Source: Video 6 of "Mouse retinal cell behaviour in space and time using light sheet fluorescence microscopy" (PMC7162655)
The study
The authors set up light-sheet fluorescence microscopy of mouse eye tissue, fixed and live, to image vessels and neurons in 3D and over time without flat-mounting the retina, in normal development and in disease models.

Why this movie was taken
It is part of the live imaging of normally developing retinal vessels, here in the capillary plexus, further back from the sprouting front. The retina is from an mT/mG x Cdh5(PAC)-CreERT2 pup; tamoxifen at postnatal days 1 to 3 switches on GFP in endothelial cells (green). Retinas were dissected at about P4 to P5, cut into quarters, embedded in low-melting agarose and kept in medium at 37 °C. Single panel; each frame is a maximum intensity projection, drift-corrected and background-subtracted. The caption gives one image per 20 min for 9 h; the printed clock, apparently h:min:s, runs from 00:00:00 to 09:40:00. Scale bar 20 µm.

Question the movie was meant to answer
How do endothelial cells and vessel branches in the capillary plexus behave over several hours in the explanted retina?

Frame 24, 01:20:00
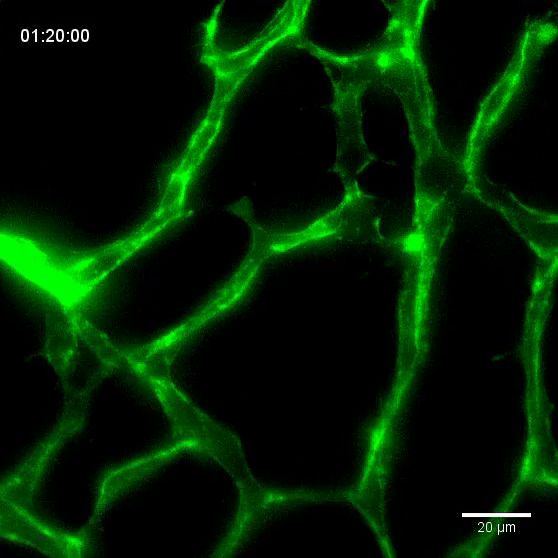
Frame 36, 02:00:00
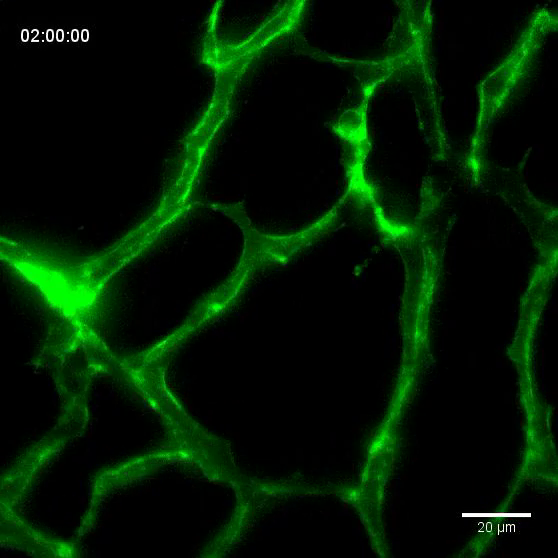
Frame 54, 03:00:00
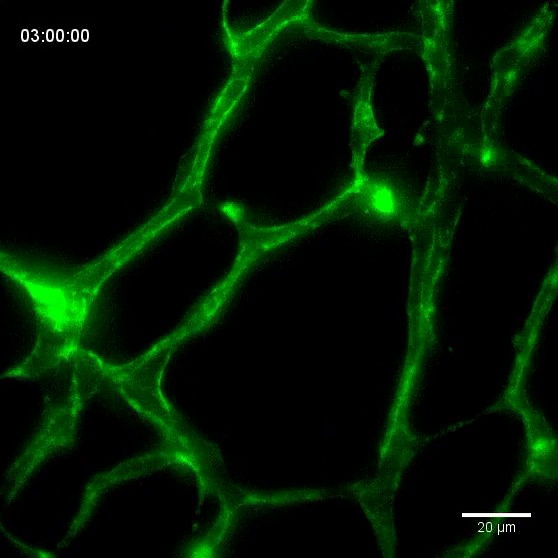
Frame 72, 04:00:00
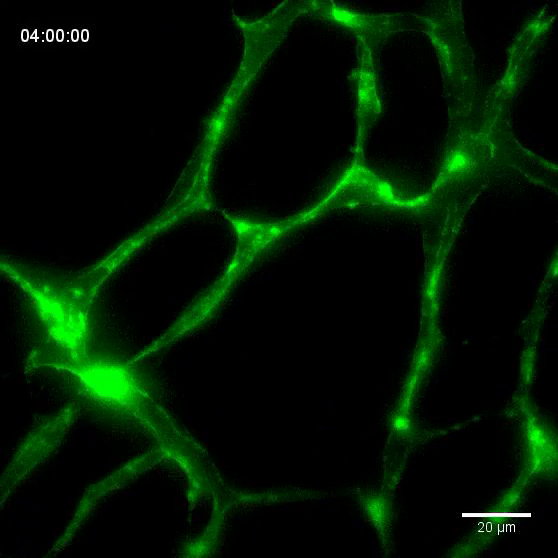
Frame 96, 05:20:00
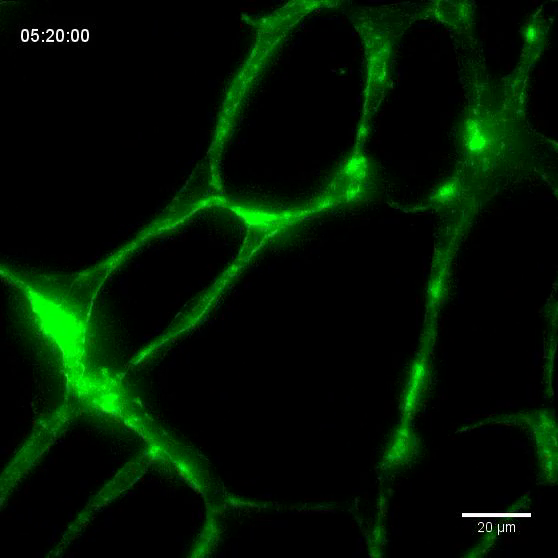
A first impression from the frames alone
Several separate endothelial sites contract or narrow in the same 20 min interval (03:20 to 03:40). The notes treat the roundings as separate events. In one sampling step the lower-left junction becomes a bright oval, a cell low on the far-right vessel rounds up, the mid-plexus branch tapers to a point, the upper-left vessel loses its double edge, and the long right-hand vessel narrows with bright beads. These sites lie many tens of µm apart. In other tissues, calcium waves, gap-junction coupling, neuronal activity or released ATP can spread contraction between cells. A temperature, medium or focus disturbance could do the same, so the synchrony may be biological or technical.

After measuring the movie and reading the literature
Cells round up together; vessels thin gradually
Three vessel cells or junctions in one field brighten and compact in the same sampling step, but the vessel thinning grouped with them runs over hours and is just as strong in other steps, so coincidence cannot be excluded.

What the claim needs first, and could not get, is a calcium or gap-junction test, finer sampling, raw stacks and logs. Cause is untested. What follows concerns timing, in one field.

The claim joins two kinds of change. The first is abrupt. Between 03:20 and 03:40 three sites compact: a thin-walled junction at lower left becomes a bright oval (bright area 26 to 223 µm²), a cell low on the far-right vessel balls up (24 to 120 µm²), and a smaller site brightens at the bottom-right junction, which the first reader missed. So 2 of the 5 named sites are abrupt roundings.

The second, narrowing, runs over hours. The upper-left vessel goes from 7.1 to 2.9 µm. Of 11 measured lines, none has its sole largest drop at this step and one ties. The mid-branch taper adjoins the lower-left oval and is probably the same event.

Is the grouping more than chance? New bright blobs: 4 of 17 onsets fall in this step, P = 0.067, and 0.08 to 0.58 at other settings. The fourth site brightens steadily; without it, P is 0.42 to 0.70. Widths: taken jointly, the 11 lines give P = 0.63 once the choice of step is allowed for, and image 7 to 8 shows a stronger joint drop. A planted 1 µm step is found, so a shared step of that size is absent.

Several measurements lean the other way. All 6 of 6 lines on the named vessels narrow here, the only step where this is so (P = 0.007 alone, 0.18 after allowance). Raw correlation is lowest here (0.782) and stays lowest, by little, with bright pixels clipped (0.868). Median local motion is second highest. No focus, gain or drift step explains this; temperature cannot be tested. The three other movies, 0 of 3 with a burst, are poor tests.

I therefore favour separate roundings over slow narrowing, at about 65%, and call the shared-contraction reading undecided, not refuted. Some cells may be dividing: the far-right one becomes two-lobed and a mid-field cell rounds and splits. Mitotic rounding is known in zebrafish vessels, stenosis and retraction in mouse retina. The lower-left cell may be blebbing.

The passages read in the paper mention neither change, and Figure 4b skips this step. Its 30, 60 and 200 min panels match clock 0:40, 1:40 and 6:20, so figure and clock disagree about twofold.

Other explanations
1. Shared signal (calcium, ATP, neural): about 10%. For: 3 abrupt sites and 6 of 6 named lines in one step. Against: neither passes allowance for choosing the step; no reporter, no propagation resolvable. In zebrafish 78.9% of calcium rises in stalk cells were independent of the adjacent tip cell.
2. Common biological cause without a signal, such as partly synchronous division, or a shared mechanical change as the network loses tension: about 12%. For: joint narrowing at images 7 to 8 (P = 0.035) shows that some steps may be shared. Against: no nuclear marker; lower-left cell does not divide cleanly; dissection was in prewarmed HBSS, which weakens a rewarming account.
3. Technical step (focus, missed time point, temperature, medium): about 12%. Against: shift 0.3 px or less, no brightening away from events, little sharpness change; clipped correlation 0.868 is above nearby two-step values of 0.77 to 0.84. StackReg removed the original drift; a temperature or medium change cannot be tested.
4. Noise or display: about 1%; bright area rises 5 to 9 fold at the two main sites.

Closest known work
Nearest for the roundings: PMC4610218 (opened), zebrafish endothelial mitotic rounding, blebbing and lumen constriction; same kind of shape change, but divisions are called stochastic, and it is in vivo and in fish. Nearest for the narrowing: PMC4401640 (opened), stenosis then retraction in mouse retina, from fixed images of selected branches. Left as new: only three roundings in one step of one explant, not shown to be linked.
PMC7162655 (opened): source, same movie, reports the connection only.
PMC6045577 (opened): live mouse cornea, pruning by lumen condensation then retraction, perfused.
PMC4720519 (opened): zebrafish endothelial calcium, mostly unsynchronised between tip and stalk cells.
PMC3531288 (abstract only): evoked calcium waves in cultured endothelial chains.

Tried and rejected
Registration, sharpness and mask area by step; clipped lag correlations and tile shuffle; TV-L1 flow gave no output; local flow: median speed here (6.5 px) is second highest, after 6.84 at image 12 to 13, which leans against my reading, while the affine part is not unusual; widths at 11 lines, brightness at 7 sites; blob detector at four settings, raw and normalised; joint width test with planted control; lag-matched detector on 3 movies, with no planted control there. Widths on the lower diagonal and lower branch are noisy because vessels leave the fixed line. All P values were computed after seeing the claim. A doubled time gap and a focus step were considered and not supported.

